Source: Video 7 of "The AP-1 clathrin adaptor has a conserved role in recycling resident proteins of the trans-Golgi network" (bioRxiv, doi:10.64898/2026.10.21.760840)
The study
The authors examine where the clathrin adaptor AP-1 is located and what it does in membrane traffic at the trans-Golgi network (TGN), using human RPE-1 cells and budding yeast.

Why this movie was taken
It follows a furin reporter in live RPE-1 cells lacking the µ1A subunit of AP-1 (µ1A KO). The reporter (red) is mScarlet joined to the membrane span and cytosolic tail of furin, a TGN protein. The tail is either wild type or mutated to remove its AP-1 recognition signals. Biotin released the reporter from the ER, it was left to gather in the Golgi for 10-15 min, then red signal outside the Golgi was photobleached. Filming began about 26 min after biotin. Frames are confocal z-stacks, average projected, one per minute; the clock appears to be hours:minutes. Two cells seem to be shown one after the other, with the clock restarting, probably wild-type then mutant construct (order not confirmed). Scale bar probably 5 µm, as in the companion movies.

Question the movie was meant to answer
In cells without µ1A, what happens over time to the Golgi signal of each furin construct, and do the two differ?

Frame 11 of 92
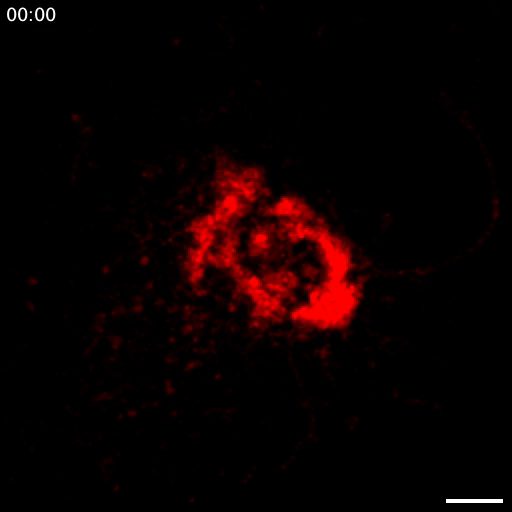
The Golgi of this µ1A KO cell is loaded with a synchronised wave of furin reporter carrying the wild-type tail, caught about 26 minutes after biotin freed it from the ER. The reporter fills a thick, looping ribbon of joined stacks roughly 15 µm across if the bar is 5 µm, brightest in one dense lobe. Averaging the z-stack flattens cisternae and TGN together, so the frame cannot say how far through the stack the cargo has moved.

Furin normally cycles among the TGN, endosomes and plasma membrane. Its cytosolic tail carries signals read by sorting adaptors, including AP-1, which works with clathrin. Without µ1A, AP-1 recognition should be impaired. Retinal pigment epithelium is reported not to express the alternative subunit µ1B [PMC4289864], so a stand-in AP-1 is unlikely if this line follows the tissue, although adaptors such as GGAs could still act on the tail. The test is whether a wild-type tail still holds reporter in the Golgi better than one lacking AP-1 signals.

Outside the Golgi, the cytoplasm is nearly dark, as expected after bleaching. Scattered dim puncta, mostly on one side of the ribbon, could be carriers that have just left or endosomes that escaped bleaching. A very thin thread about 25 µm long runs from close to the ribbon's rim and curves around a dark zone, probably the nucleus. It is most likely a TGN tubule already drawn out, so export has probably begun. One frame cannot show retention or exit; this is the starting load.

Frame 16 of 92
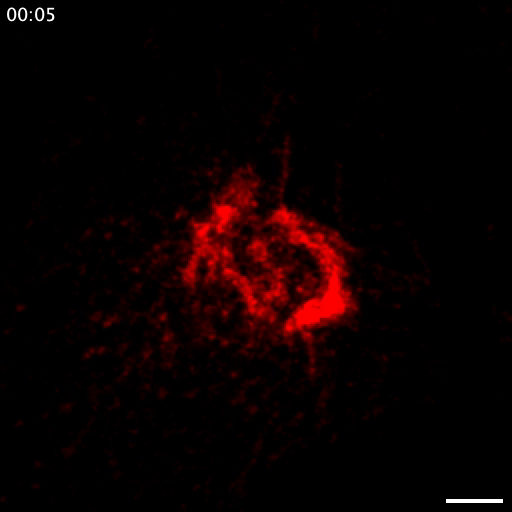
The Golgi is now exporting furin reporter, and it does so without µ1A. Over five minutes the ribbon thins and dims, losing about a tenth of its signal, and its densest lobe narrows. Signal outside the Golgi meanwhile rises by more than half, as faint puncta gather in the cytoplasm, mainly on the side that already had some. The signal in the whole field hardly changes, so cargo is leaving in carriers rather than simply bleaching, although the near-saturated lobe could hide part of the loss. Some puncta could be endosomes receiving it.

Thin processes also project from the ribbon. One, about 6-8 µm long, becomes clear at its upper rim at 4 minutes and persists at 5; others extend below the dense lobe. These are probably TGN-derived tubules drawn out along microtubules by motors, although a carrier moving during the z-stack could also be smeared into a line. Other adaptors, or an adaptor-independent route, could load them.

The long thread around the probable nucleus is largely gone within a minute, as expected of a tubule that detaches or retracts.

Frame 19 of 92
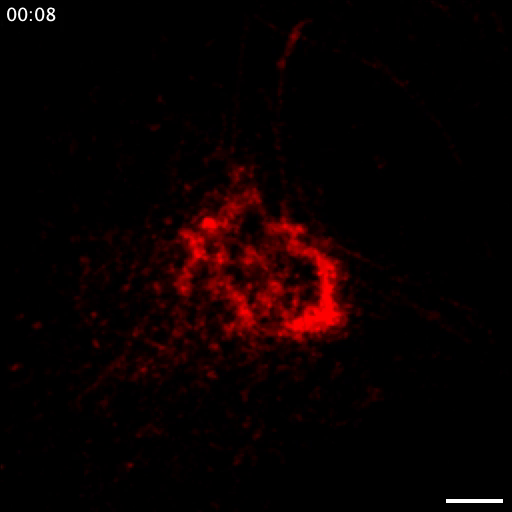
The Golgi pulls one TGN tubule far out into the cytoplasm, then the tubule seems to begin coming apart. Rooted at the same point on the upper rim, it lengthens from about 6 to 16 µm between 5 and 6 minutes and forks at its tip at 7. By 8 minutes its stem is faint and broken near the Golgi, while reporter is concentrated in a swollen outer segment about 4 µm long. This fixed root over several minutes makes a smeared carrier unlikely. The net advance, about 0.16 µm/s, is within reach of a kinesin on a microtubule. Fission probably is releasing the outer part as a large carrier, though cargo draining outward through a still-connected neck could look similar.

Other faint filaments radiate from the ribbon by 8 minutes, and the dense lobe dims further, partly perhaps through bleaching. So without µ1A the TGN still makes furin-bearing tubules; whether they depend on the tail's signals awaits the other construct.

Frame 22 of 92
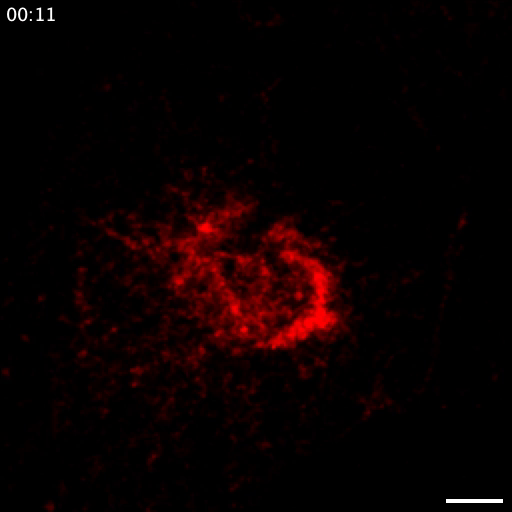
The Golgi has probably now released the long tubule. Its swollen outer segment slims at 9 minutes while part of the stem persists, and both are almost gone at 10, which favours fission over cargo draining through an intact neck.

A very thin furin-bearing tubule, meanwhile, follows a wide arc around a dark zone beside the Golgi, probably the nucleus. It extends along the arc at 8-9 minutes. By 10 it has a bright rear end clear of the Golgi, and that end advances about 10 µm by 11 (roughly 0.16 µm/s), so this is a free carrier moving at a pace suited to motor transport on a microtubule. It may be the released tubule itself, but one frame per minute cannot prove that.

The ribbon loses more reporter: its dense lobe thins to a crescent and the opposite side grows diffuse, with short projections. Export thus continues without µ1A, although bleaching may add to the dimming.

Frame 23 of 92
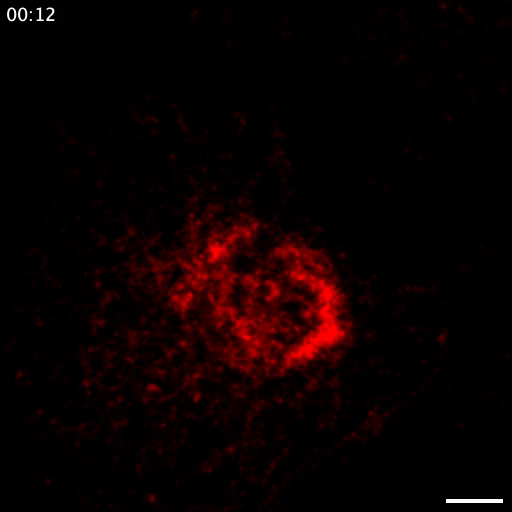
The freed furin carrier keeps travelling around the probable nucleus, still on the same arc. Its bright rear end moves on by about 10 µm, or nearer 9 µm once a shift of about 2 µm shared with the Golgi is subtracted. That gives about 0.15 µm/s, close to the previous minute's pace. A thin thread still runs ahead of the rear end as the track behind it empties, so this is an elongated tubule being drawn along lengthwise. Motors pulling it along a microtubule, probably one curving around the nucleus, would explain this, although the filament itself is unlabelled and one-minute sampling hides any pauses.

The Golgi's dense crescent holds its reporter over this minute, with no clear dimming. The slender projections on the opposite side have shortened or vanished, while puncta persist in the cytoplasm there. Export without µ1A therefore still looks partial: much cargo remains in the ribbon, and one minute is too short to measure its loss.

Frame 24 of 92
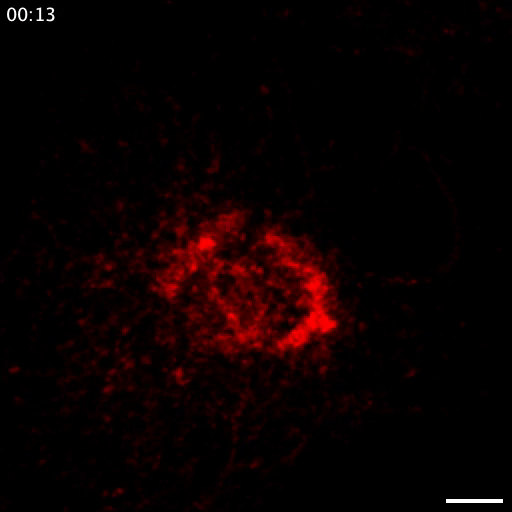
The Golgi is still exporting furin reporter through fine tubules. The carrier has probably left its arc: its rear end was already past this stretch a minute ago, moving away. Yet a new thread nearly 20 µm long now lies on the part of the arc it vacated. The thread's other end hooks back to within about 2 µm of the ribbon's rim, along a faint streak already present a minute ago, so this is most likely a second tubule drawn out from the Golgi. It retraces closely the route of the thread seen at 0 minutes, which suggests that tubules share a lasting track, probably a microtubule. The hook crosses the dark zone I took for the nucleus, so either the tubule passes over or under the nucleus, which a z-projection would flatten, or the nucleus fills less of that zone.

A second strand, about 10 µm long, now stands out below the ribbon, running outward as expected for a tubule drawn along a microtubule.

The ribbon drifts about 1 µm and its dense crescent looks narrower and patchier. Roughly three-quarters of the starting reporter remains there, and one minute cannot separate export from cisternae rearranging.

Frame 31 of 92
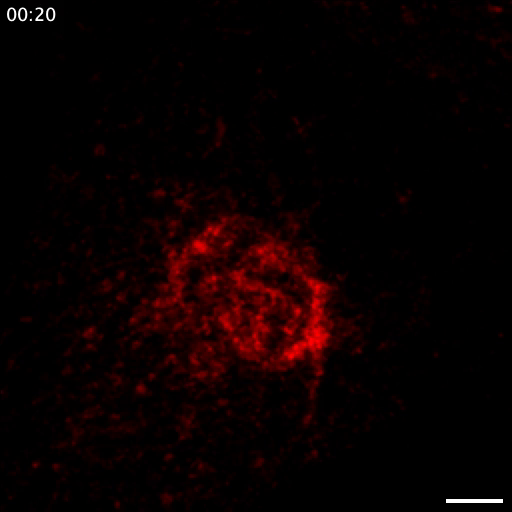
The Golgi keeps exporting furin reporter over these seven minutes, and one part of the ribbon appears to send out tubules repeatedly. The strand below the ribbon reaches the Golgi's lower edge at 14 minutes, survives mainly as outer fragments at 15 and is gone by 16, as expected if it detached and moved off. A second tubule, about 4 µm long, projects from the dense crescent's lower end at 14 minutes, where processes also showed at 4-5. It is longer at 16, faint at 18, then about 6 µm long at 19 and 20, with a small swelling at its tip by 20. This could be one tubule retracting and regrowing, or successive tubules using the same TGN exit site and microtubule.

The crescent narrows and dims more than the rest of the ribbon, which is now a finer, more even mesh. Uniform bleaching alone would not readily explain that difference, so export or spreading within the ribbon probably contributes. Still, about 70% of the starting signal remains in the Golgi at 20 minutes, so loss without µ1A is gradual in this cell.

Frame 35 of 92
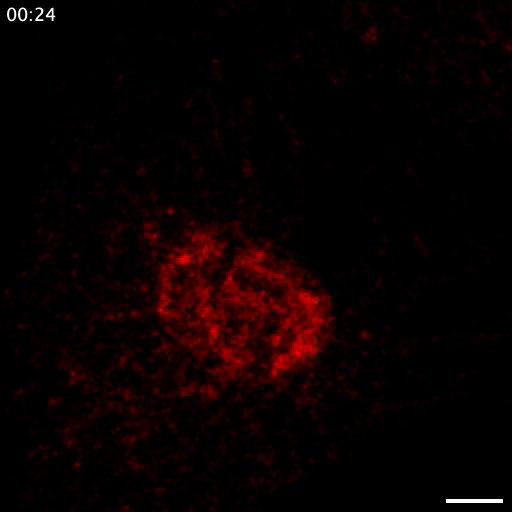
The Golgi is rearranging its ribbon while fine tubules probably keep carrying furin reporter away. The tubule below the dense crescent fades at 21 minutes and is gone by 22. No outer fragment can be followed, so it could have detached or retracted. By 23-24 minutes, very faint threads, some about 8 µm long, run outward beyond the crescent, as if TGN tubules or carriers are now using microtubules on that side, though they are close to background.

Reporter is also arriving far from the Golgi. Fine puncta become clear on the other side of the probable nucleus by 22 minutes. They could be endosomes or plasma membrane, and the field does not show whether they belong to this cell or a neighbour.

The crescent roughly doubles in width between 22 and 24 minutes and becomes patchier, while a gap opens in the ribbon's upper edge. Cisternae spreading or tilting would explain both; the projection cannot show whether the ribbon is actually severed there. This weakens my use of the crescent's earlier narrowing as a sign of export, although the whole Golgi's signal has also fallen, to about two-thirds of its start. Most of the loaded reporter therefore still sits there.

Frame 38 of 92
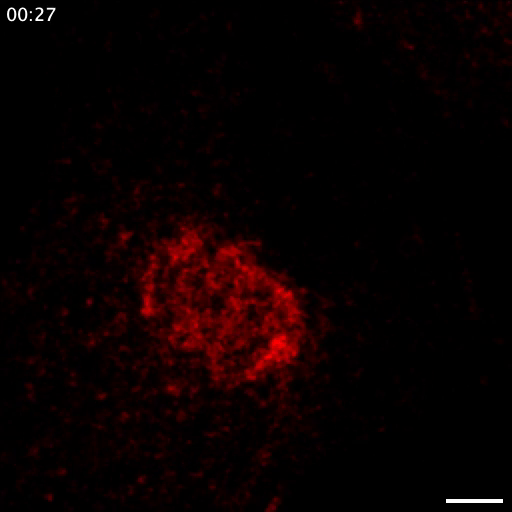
The Golgi appears to reuse the exit site at the lower end of its crescent. A thin furin-bearing tubule about 4 µm long projects there at 26 minutes, where tubules appeared at 16-20. By 27 a broken trail of faint reporter runs on in roughly the same direction, ending in a short streak about 12 µm from the ribbon. That fits a tubule stretched and fragmented along a microtubule, or several carriers sharing one track; continuity cannot be traced at one frame per minute. The faint threads beyond the crescent's outer side have largely gone.

The ribbon itself keeps remodelling. The crescent draws in toward a compact lower focus, and the whole Golgi shifts and narrows by 1-2.5 µm. The deep cleft beneath its upper edge fills with mesh from 25 minutes, leaving a shallow notch, so the earlier gap was probably rearranged cisternae rather than lasting severing. The ribbon still holds much of its reporter, with no clear drop over these three minutes.

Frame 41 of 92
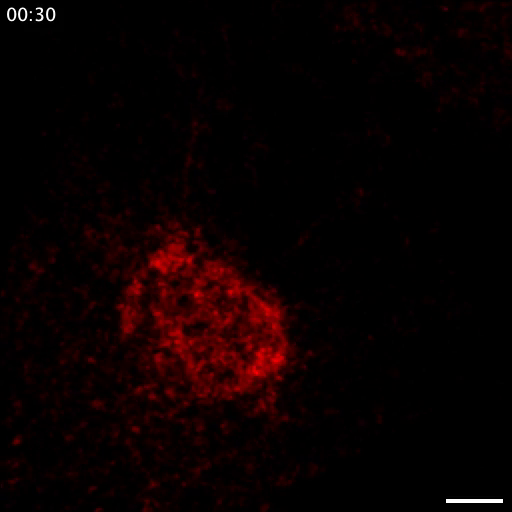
The Golgi keeps sending out fine furin-bearing tubules without µ1A, and not from one side only. At 28 minutes a streak about 8 µm long runs outward below the crescent, along roughly the path of the earlier broken trail, while a faint strand about 10 µm long arcs away beyond the ribbon's upper edge. Both are gone by 29, probably because the carriers moved on or fragmented. At 30 another faint thread, about 7 µm long, lies above the ribbon with a gap of 2-3 µm at its base, so it may already be detached. Only a short stub remains at the crescent's lower end, which keeps the repeated-exit-site idea plausible but unproven.

The ribbon still rearranges as the Golgi drifts about 2 µm. A side strip stands apart from the main mesh at 29, and the gap partly fills by 30, while the crescent's compact focus spreads and grows patchy. That looks like shifting cisternae rather than cargo loss, as total reporter in the ribbon shows no clear drop.

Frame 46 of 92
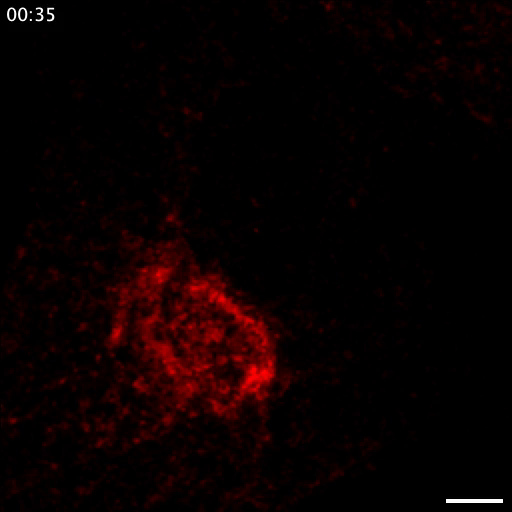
The Golgi ribbon is reorganising into a more open loop without a net loss of furin reporter. Its total signal is the same at 35 minutes as at 30, and has held near two-thirds of the starting load since about 23 minutes. From 32 minutes a dark lane separates the side arm from the main mesh and remains to 35, so the gap that partly filled at 30 was not closing for good. The arm could still connect above or below, since the projection cannot show severing. Reporter concentrates in the crescent's lower focus, most compactly at 34, and along the outer rim by 35, while the interior looks sparser. Cisternae shifting or turning edge-on probably explain this better than selective export.

Fine tubules or carriers still form, but are very faint. The thread above the ribbon persists at 31, and broken pieces reappear on much the same path at 33-34, suggesting a shared microtubule. At 34-35 a strand about 5 µm long again drops from the crescent's lower end, modest support for a reused exit site.

Continuing carriers with a steady Golgi pool suggest that return traffic now roughly balances exit, which would mean furin is retrieved without µ1A. A remaining fraction that simply cannot leave would look the same.

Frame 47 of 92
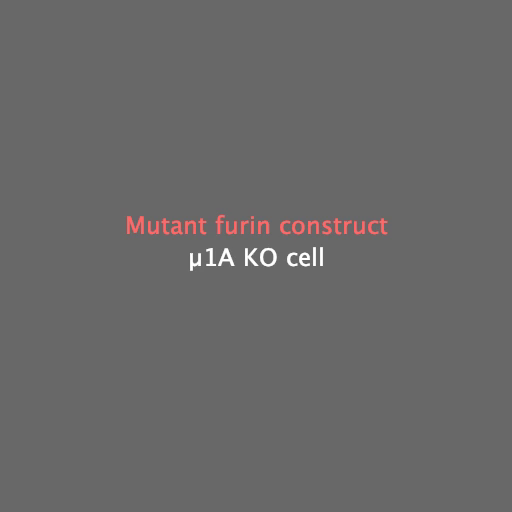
The movie now moves to a second µ1A KO cell, this one carrying furin with its AP-1 recognition signals mutated. No cell is shown here, so there is no new biology to read.

The first cell, with the wild-type tail, lost about a third of its Golgi reporter over the first 23 minutes and then held steady to 35 minutes, about an hour after biotin, despite repeated fine tubules. This is the baseline for comparison. If the signals work only through µ1A-containing AP-1, the mutant should follow the same course, because the tail has lost its reader in both cells. Faster or more complete loss of the mutant would suggest that something still reads the wild-type signals. Another adaptor, such as GGAs or a retrieval route from endosomes, is a better candidate than µ1B, which retinal pigment epithelium is reported to lack [PMC4289864]. Differences in starting load, bleaching and ribbon shape between single cells could also mimic a modest difference.

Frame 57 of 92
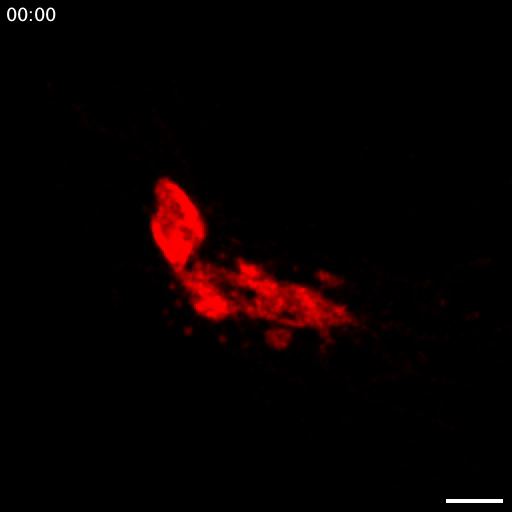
The Golgi of the second µ1A KO cell starts out heavily loaded with mutant furin, so the tail without AP-1 signals has not prevented accumulation there. The reporter fills an elongated ribbon about 22 µm end to end, with a dense, spindle-shaped lobe about 8 µm long joined to a looser mesh of probable stacks. The lobe looks close to saturated, so early loss from it could be hidden; the mesh will be the more sensitive guide.

Puncta cluster along the ribbon's lower edge, and very faint threads lie farther out, so some reporter is probably already in carriers or endosomes, although incomplete bleaching could leave the same pattern. A round body about 2 µm across just below the ribbon could be a separate Golgi element or a large endosome.

This is the mutant's starting load, about 26 minutes after biotin. One time point cannot show whether it leaves faster than wild-type furin, and the different ribbon shape means each cell is best compared with its own start.

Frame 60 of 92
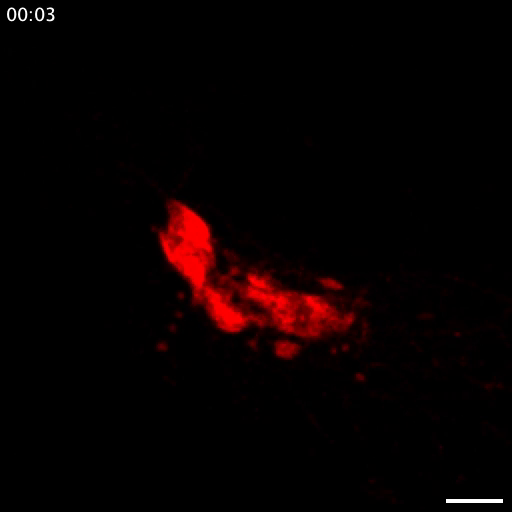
The Golgi of this second cell is probably exporting mutant furin already, so fine carriers form without µ1A even when the tail lacks its AP-1 signals. By 3 minutes, more faint puncta and short streaks lie in the cytoplasm beyond the ribbon's far end, some 10-15 µm out. Two very faint threads also diverge from the tip of the dense lobe, probably TGN tubules drawn along different microtubules.

A few brighter puncta below the ribbon move away by only about 1-2 µm per minute, if they are the same bodies in each frame. That net pace is far slower than the first cell's long carrier, so they may be endosomes or pausing carriers. The round body stays beside the ribbon as the Golgi drifts 1-2 µm, fitting a tethered Golgi element better than a roaming endosome.

The mesh rearranges, with a clearer gap beside the arm below the lobe, but shows no obvious dimming. Loss is therefore small so far, although saturation could hide some in the lobe.

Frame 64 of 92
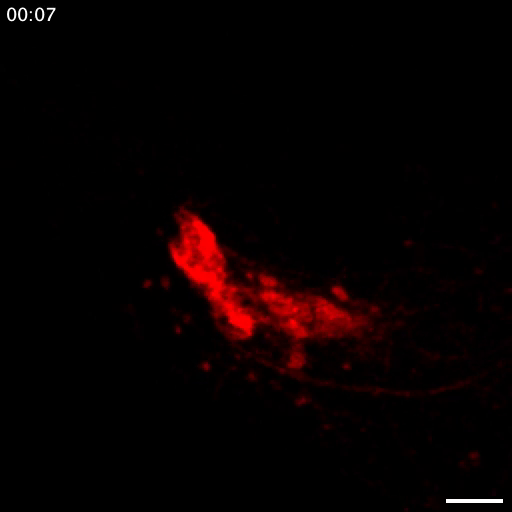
The Golgi is now exporting mutant furin through very long tubules, so neither µ1A nor the tail's AP-1 signals is needed to make one. At 4 minutes a fine thread about 15 µm long leaves the dense lobe's tip and is largely gone a minute later. At 5 minutes another, at least 25 µm long, sweeps from beside the lower arm beneath the ribbon and out of the field. It keeps nearly the same curve at 6 and 7, while its outer part brightens and its end near the arm becomes faint. Cargo moving outward or a detaching tubule would fit; successive carriers sharing one microtubule could look similar. If it grew from the Golgi within that minute, its tip averaged at least 0.4 µm/s, plausible for kinesin.

The mesh dims by 7 minutes and the lobe looks less saturated, while signal outside the ribbon has more than doubled since 0. The Golgi has lost about an eighth of its signal and the whole field almost none, so export explains most of this. Wild-type furin had lost the same share by this clock time, so the mutated tail does not speed early exit here.

By 7 minutes a neck seems to join the round body to the ribbon, strengthening the Golgi-element reading, although overlap in projection could mimic it.

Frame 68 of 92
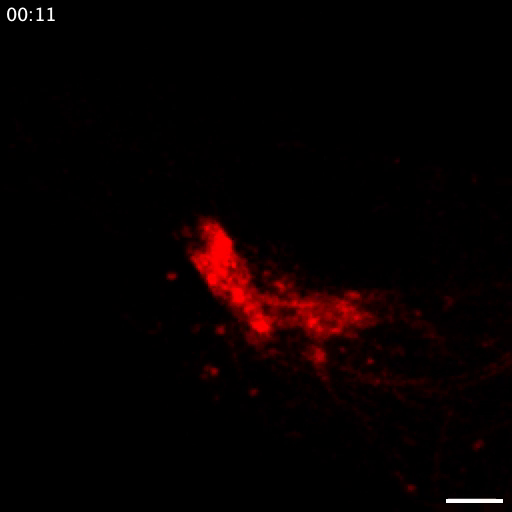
The Golgi is exporting mutant furin along several routes, with one probable track in repeated use. The long thread beneath the ribbon has lost most of its Golgi-side part by 8 minutes, as a detaching tubule would, yet faint reporter still marks its outer curve at 11. A free carrier at the first cell's pace should have moved well along by then, so successive carriers probably share a microtubule there, though a stalled remnant is possible.

A fine tubule about 10 µm long extends from the dense lobe's tip at 8 minutes, looks shorter at 9 and is barely visible by 10. The round body sends out its own thread at 9, and by 11 tapers into a tail about 6 µm long. With its neck to the ribbon persisting, this supports a Golgi element that exports cargo.

The lobe is patchier and less saturated by 11, probably through export plus bleaching. The mesh changes less clearly, so faster loss than wild-type furin remains unproven.

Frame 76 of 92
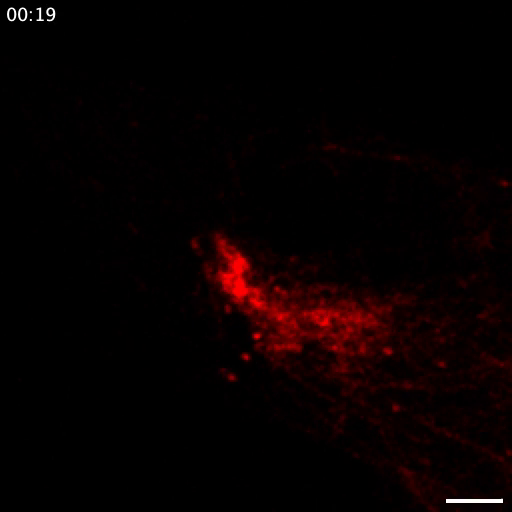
The Golgi is now losing mutant furin to the cytoplasm on a larger scale, through many fine tubules and carriers rather than one burst. Over eight minutes the dense lobe shrinks from about 11 to 7 µm long and narrows by roughly half, while its lower part merges into a dimmer, more diffuse mesh. Over the same period, threads and puncta fill the cytoplasm beyond the ribbon's lower side and far end. The Golgi falls from about three-quarters to about 60% of its starting signal while the signal in the whole field barely changes, so this is export far more than bleaching.

The round body extends a long thread at 12 minutes, then loses its separate outline by 16-19, so it has probably emptied or merged with the mesh. Short threads leave the lobe's tip at 14-15, and reporter later outlines the far side of the probable nucleus.

Up to about 13 minutes the two constructs had left at similar rates. They now begin to part: at 19 minutes the wild-type Golgi still held about 70% of its start. Mutant furin keeps draining while wild-type loss was slowing, which hints that something still holds or returns the wild-type tail without µ1A, though this compares only two cells.

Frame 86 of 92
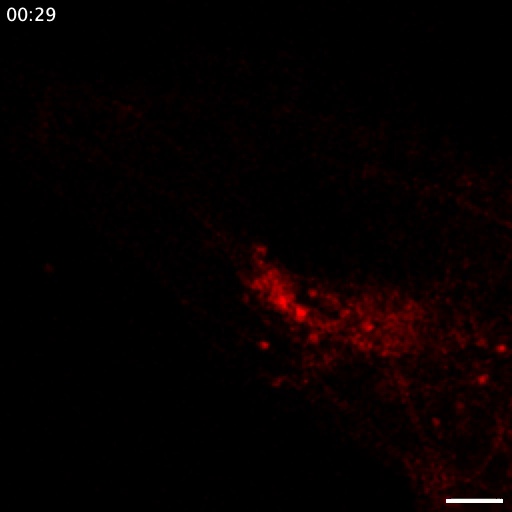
The Golgi keeps losing mutant furin, steadily rather than in a burst, and the cargo now reaches the opposite side of the cell too. Over ten minutes its signal drops from about 60% to under 40% of the start, as the dense lobe dims and breaks into patches and the mesh fades to an even haze. The whole field dims by only about a tenth, so bleaching explains little of this.

At 23-24 minutes the lobe's tip sends out a tubule about 14 µm long, and by 26 a fainter, broken trail reaches roughly 17 µm along a similar line, as if a tubule fragmented on a microtubule or several carriers shared it. By 29, weak signal spreads through that formerly dark region, 15-20 µm from the lobe. This could be delivery to the plasma membrane, or dispersed endosomes.

Rounded puncta around the ribbon persist, a few seeming ring-like, so endosomes receiving cargo are likely.

At this clock time wild-type furin was holding steady at about 70% of its start. The gap suggests that the wild-type tail is still recognised somewhere without µ1A, but two cells with different ribbons and starting loads cannot establish it.

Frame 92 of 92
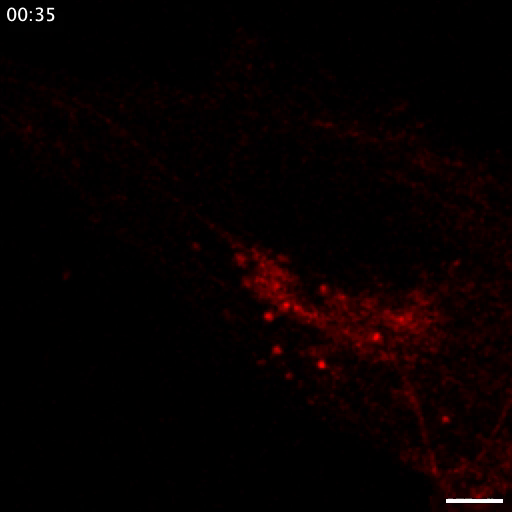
The Golgi has nearly stopped losing mutant furin on balance, holding at roughly 35-40% of its start, although fine carriers still run along two established routes. The lobe's tip projects a thread about 16 µm long at 32 minutes, and by 35 a broken faint trail extends roughly 20 µm on much the same line used at 23-26. A straight thread about 10 µm long below the mesh persists throughout, so carriers probably share a microtubule there, though a stable tubule or membrane fold is possible.

Reporter is spreading over the cell surface, probably. A fine, even haze strengthens on both sides of the nucleus and now picks out the cell's edge and a small protrusion, which fits delivery to the plasma membrane better than separate endosomes, though no surface marker is present. Bright puncta beneath the lobe rise to about five at 31-33 minutes and stay nearby. Similar groups have come and gone since the start, so they are more like endosomes exchanging cargo than departing carriers.

The mutant Golgi is now a faint remnant, whereas wild-type furin still held about two-thirds of its load at 35 minutes. The two left at the same rate at first, so the wild-type signals seem not to slow first exit without µ1A. They more likely allow another adaptor or retrieval route to return furin to the TGN later. One cell each leaves this suggestive.

